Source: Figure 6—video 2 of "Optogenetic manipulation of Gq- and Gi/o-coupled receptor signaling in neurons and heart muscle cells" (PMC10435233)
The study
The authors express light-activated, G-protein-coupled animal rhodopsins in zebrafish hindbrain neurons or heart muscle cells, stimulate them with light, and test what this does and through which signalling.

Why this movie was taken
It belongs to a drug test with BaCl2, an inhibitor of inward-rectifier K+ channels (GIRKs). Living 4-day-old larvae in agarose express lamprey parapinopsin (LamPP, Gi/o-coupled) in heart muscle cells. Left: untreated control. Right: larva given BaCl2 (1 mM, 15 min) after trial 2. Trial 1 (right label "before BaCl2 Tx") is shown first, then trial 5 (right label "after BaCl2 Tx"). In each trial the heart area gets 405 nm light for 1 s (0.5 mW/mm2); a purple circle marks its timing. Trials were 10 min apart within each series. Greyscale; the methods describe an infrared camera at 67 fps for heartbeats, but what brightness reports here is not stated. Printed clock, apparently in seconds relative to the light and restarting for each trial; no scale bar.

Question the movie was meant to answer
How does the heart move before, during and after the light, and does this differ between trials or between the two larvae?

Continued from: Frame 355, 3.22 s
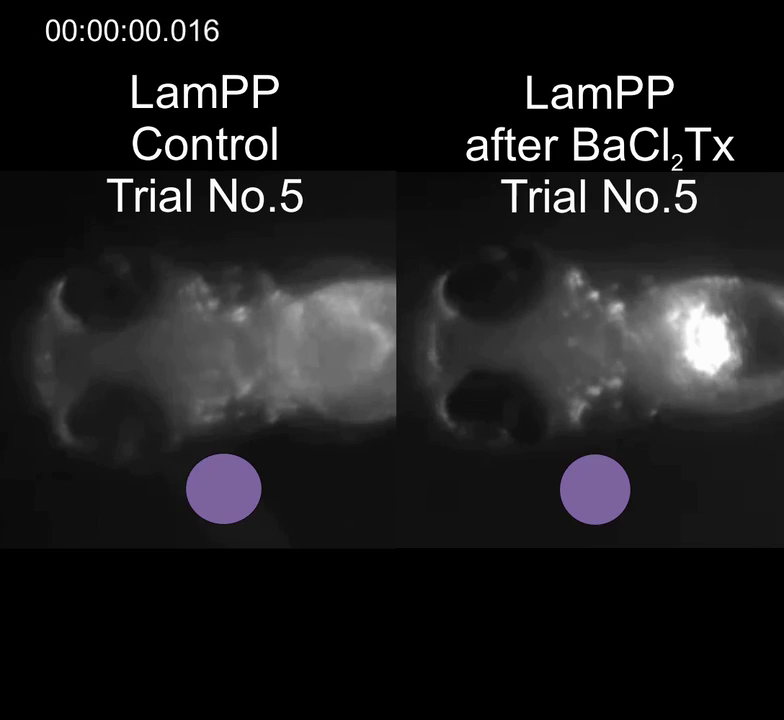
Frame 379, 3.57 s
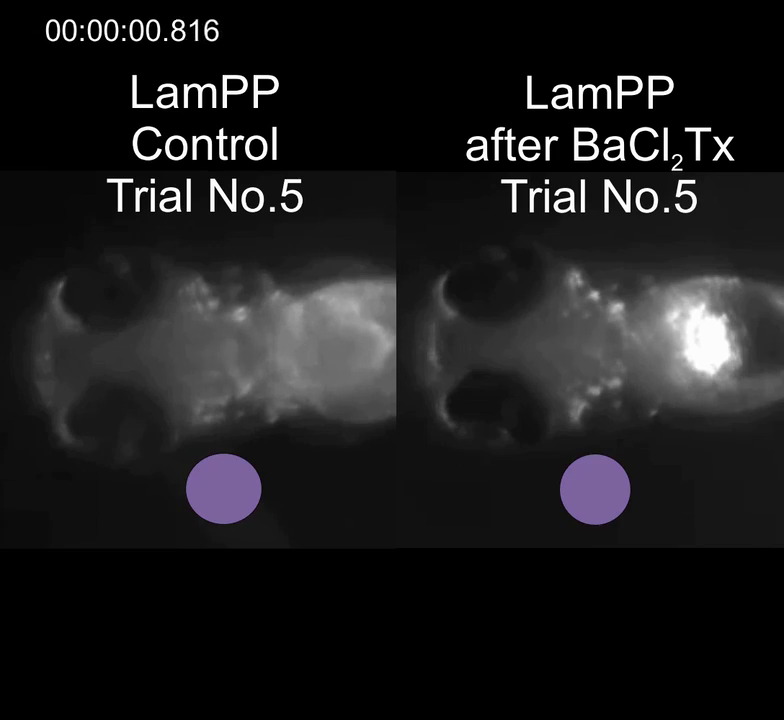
The barium-treated heart keeps beating under the violet light while the control heart beats once more and then fails, as expected if inward-rectifier channels such as GIRKs are the main brake. In the treated larva, the midline patch between the gill-region spots brightens at 0.05 s and again at 0.55 s on the printed clock, and the tissue nearer the belly is already brightening for the next beat at 0.8 s. The dark patch ahead of the belly narrows and widens along with it, as a blood-filled chamber would. The roughly 0.5 s spacing is close to its rhythm before the light.

The control's patch brightens at about 0.2 s and is dim again by 0.45 s, its last full beat. From about 0.6 s, when the next was due, it brightens only partly and stays there, probably the chamber settling into a relaxed shape. Gi/o braking has thus survived repeated stimulation. LamPP can presumably still activate Gi/o in the treated cells, but barium-blocked pores let them reach threshold.

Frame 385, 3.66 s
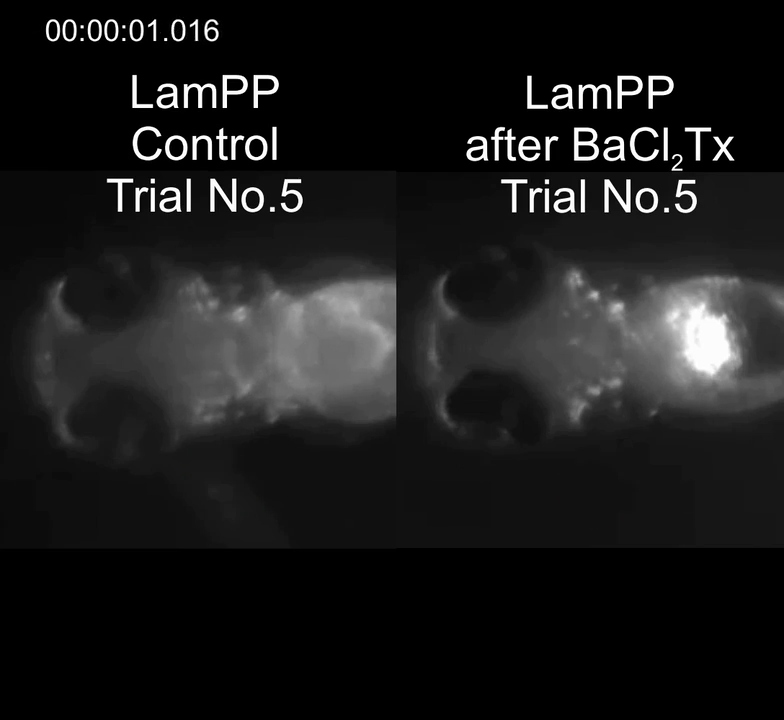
The barium-treated heart completes another beat as the pulse ends, so active LamPP is failing to hold it below threshold. The tissue nearer its belly brightens until about 0.9 s on the printed clock and the forward patch follows, peaking at 0.98 s and fading by 1.016 s, when the marker is off. The previous forward peak was at 0.55 s, so the spacing is 0.43 s, within the rhythm it had before the light. The rear-to-front order is kept, so excitation still appears to travel through the heart normally.

The control's patch stays nearly constant, making more than half a second without a full beat; beats due at about 0.6 and 1.0 s have been missed. In trial 1 the now-treated heart was also still late in the pulse, so its beating now fits loss of K+ current rather than a naturally weak responder. Barium's block of other Kir channels could contribute to this rescue.

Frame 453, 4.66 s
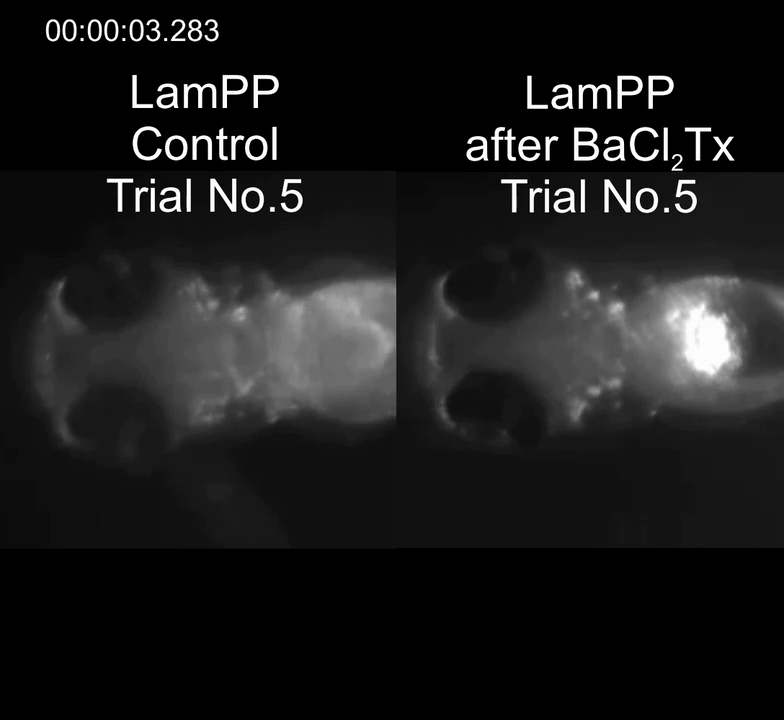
The control heart stays arrested after the light while the barium-treated heart beats on without a pause. In the treated larva, the midline patch brightens at 1.45, 1.88, 2.32, 2.75 and 3.12 s on the printed clock, one beat about every 0.42 s and, if anything, slightly faster than before the light. No delayed arrest appears, so lowered cAMP, which barium should leave untouched, has no visible slowing effect within about 2 s of the pulse.

In the control, the patch between gill region and yolk never repeats its earlier brightening and dimming from 1.016 to 3.283 s, a stretch that would have held about five beats. Only slow shading changes remain, and a brief change at about 2.2 s affects both larvae at once, so it comes from the recording. As in trial 1, the arrest outlasts the light, which fits stable active LamPP keeping βγ on GIRK channels in the dark.

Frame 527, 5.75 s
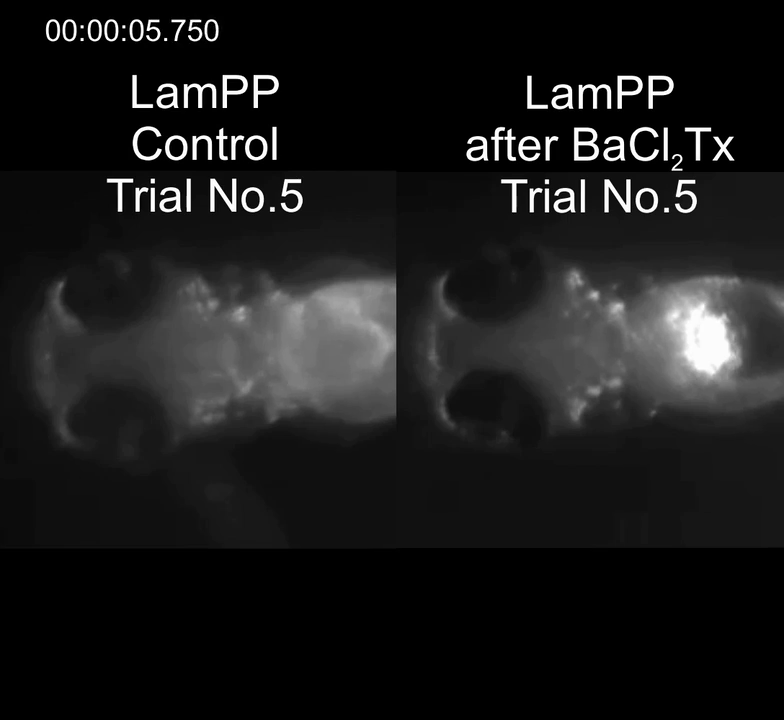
The control heart remains arrested to 5.750 s on the printed clock, while the barium-treated heart beats throughout. The treated larva's midline patch brightens at 3.58, 3.98, 4.42, 4.85, 5.28 and 5.68 s, a regular 2.4 beats per second, so barium prevents the arrest for the whole period shown rather than merely shortening it.

The control's patch shows no full beat, now about 5 s after its last one ended. From about 3.9 s the strip just ahead of its yolk grows slightly paler over nearly a second. This is too slow for a beat; blood shifting in a relaxed heart or vein, or a small drift of the yolk, could cause it. The small step at about 4.9 s occurs in both larvae at once and is a recording effect. βγ is therefore probably still holding GIRKs open nearly 5 s after the light, and recovery is not shown.

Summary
Pacemaker cells at the heart's venous inlet drive the larval beat. LamPP should let violet light activate Gi/o in the heart muscle cells. Released βγ can open GIRK channels, and K+ efflux would hold the cells below threshold; lowered cAMP may also slow them. Barium blocks inward-rectifier pores downstream of LamPP.

In trial 1, both undrugged hearts beat about 2.5–2.6 times per second before the light. The control kept that spacing through the light, started its last beat at 1.03 s on the printed clock, and then stopped outright. The right heart's last clear beat was at about 0.2–0.3 s; a body twitch at 0.3–0.8 s could hide one more. Neither beat again by 6.0 s.

In trial 5, both hearts beat before the light, the control at 2.3 and the treated heart at 2.1 per second. The control made its last full beat at about 0.2 s and was still arrested at the end. The barium-treated heart beat without interruption before, during and after the light, at about 2.1–2.4 per second.

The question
The movie answers this clearly for these two larvae. Before the light, each heart beat regularly in both trials. In trial 1, both undrugged hearts stopped, one during the light and one just after it (about 0.3–0.8 s and 1.4 s), and stayed stopped for at least 4.6 s. In trial 5, the control stopped again, within about 0.6 s of light onset, but the barium-treated heart never paused. This favours inward-rectifier current, plausibly GIRK, as the main brake; in mouse heart cells a selective GIRK blocker likewise removed most of a Gi opsin's effect (PMC8721037). The control argues against simple fatigue. Recovery is not shown, the chambers are poorly outlined, barium is not GIRK-selective, and there is one larva per condition.

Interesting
The control in trial 1 kept its normal spacing until one last beat just after the light, then missed the next outright. I am fairly confident of the timing. It suggests a threshold that K+ current must cross, with βγ still building after the light. Delays differed between larvae and trials (last beats began at roughly 0.2 to 1.0 s), so varying light dose and LamPP level while recording membrane voltage would test this.

The control beat normally before trial 5 although active LamPP is stable (PMC8097317). Arrestin binding and removal of the opsin (PMC3031554), or stray visible light, could explain it; I am unsure which. Recovery could be timed in darkness, with and without green light, and after blocking receptor kinases.

The treated heart did not slow during or after the light, as if lowered cAMP had little effect within 5 s. I am confident of the beating, less so of the cause, because cAMP was not measured. A cAMP sensor together with tertiapin-Q would test this and separate GIRKs from other Kir channels. The gap ahead of the control's yolk also darkened slowly after arrest in trial 1, perhaps passive filling, but this did not repeat in trial 5.

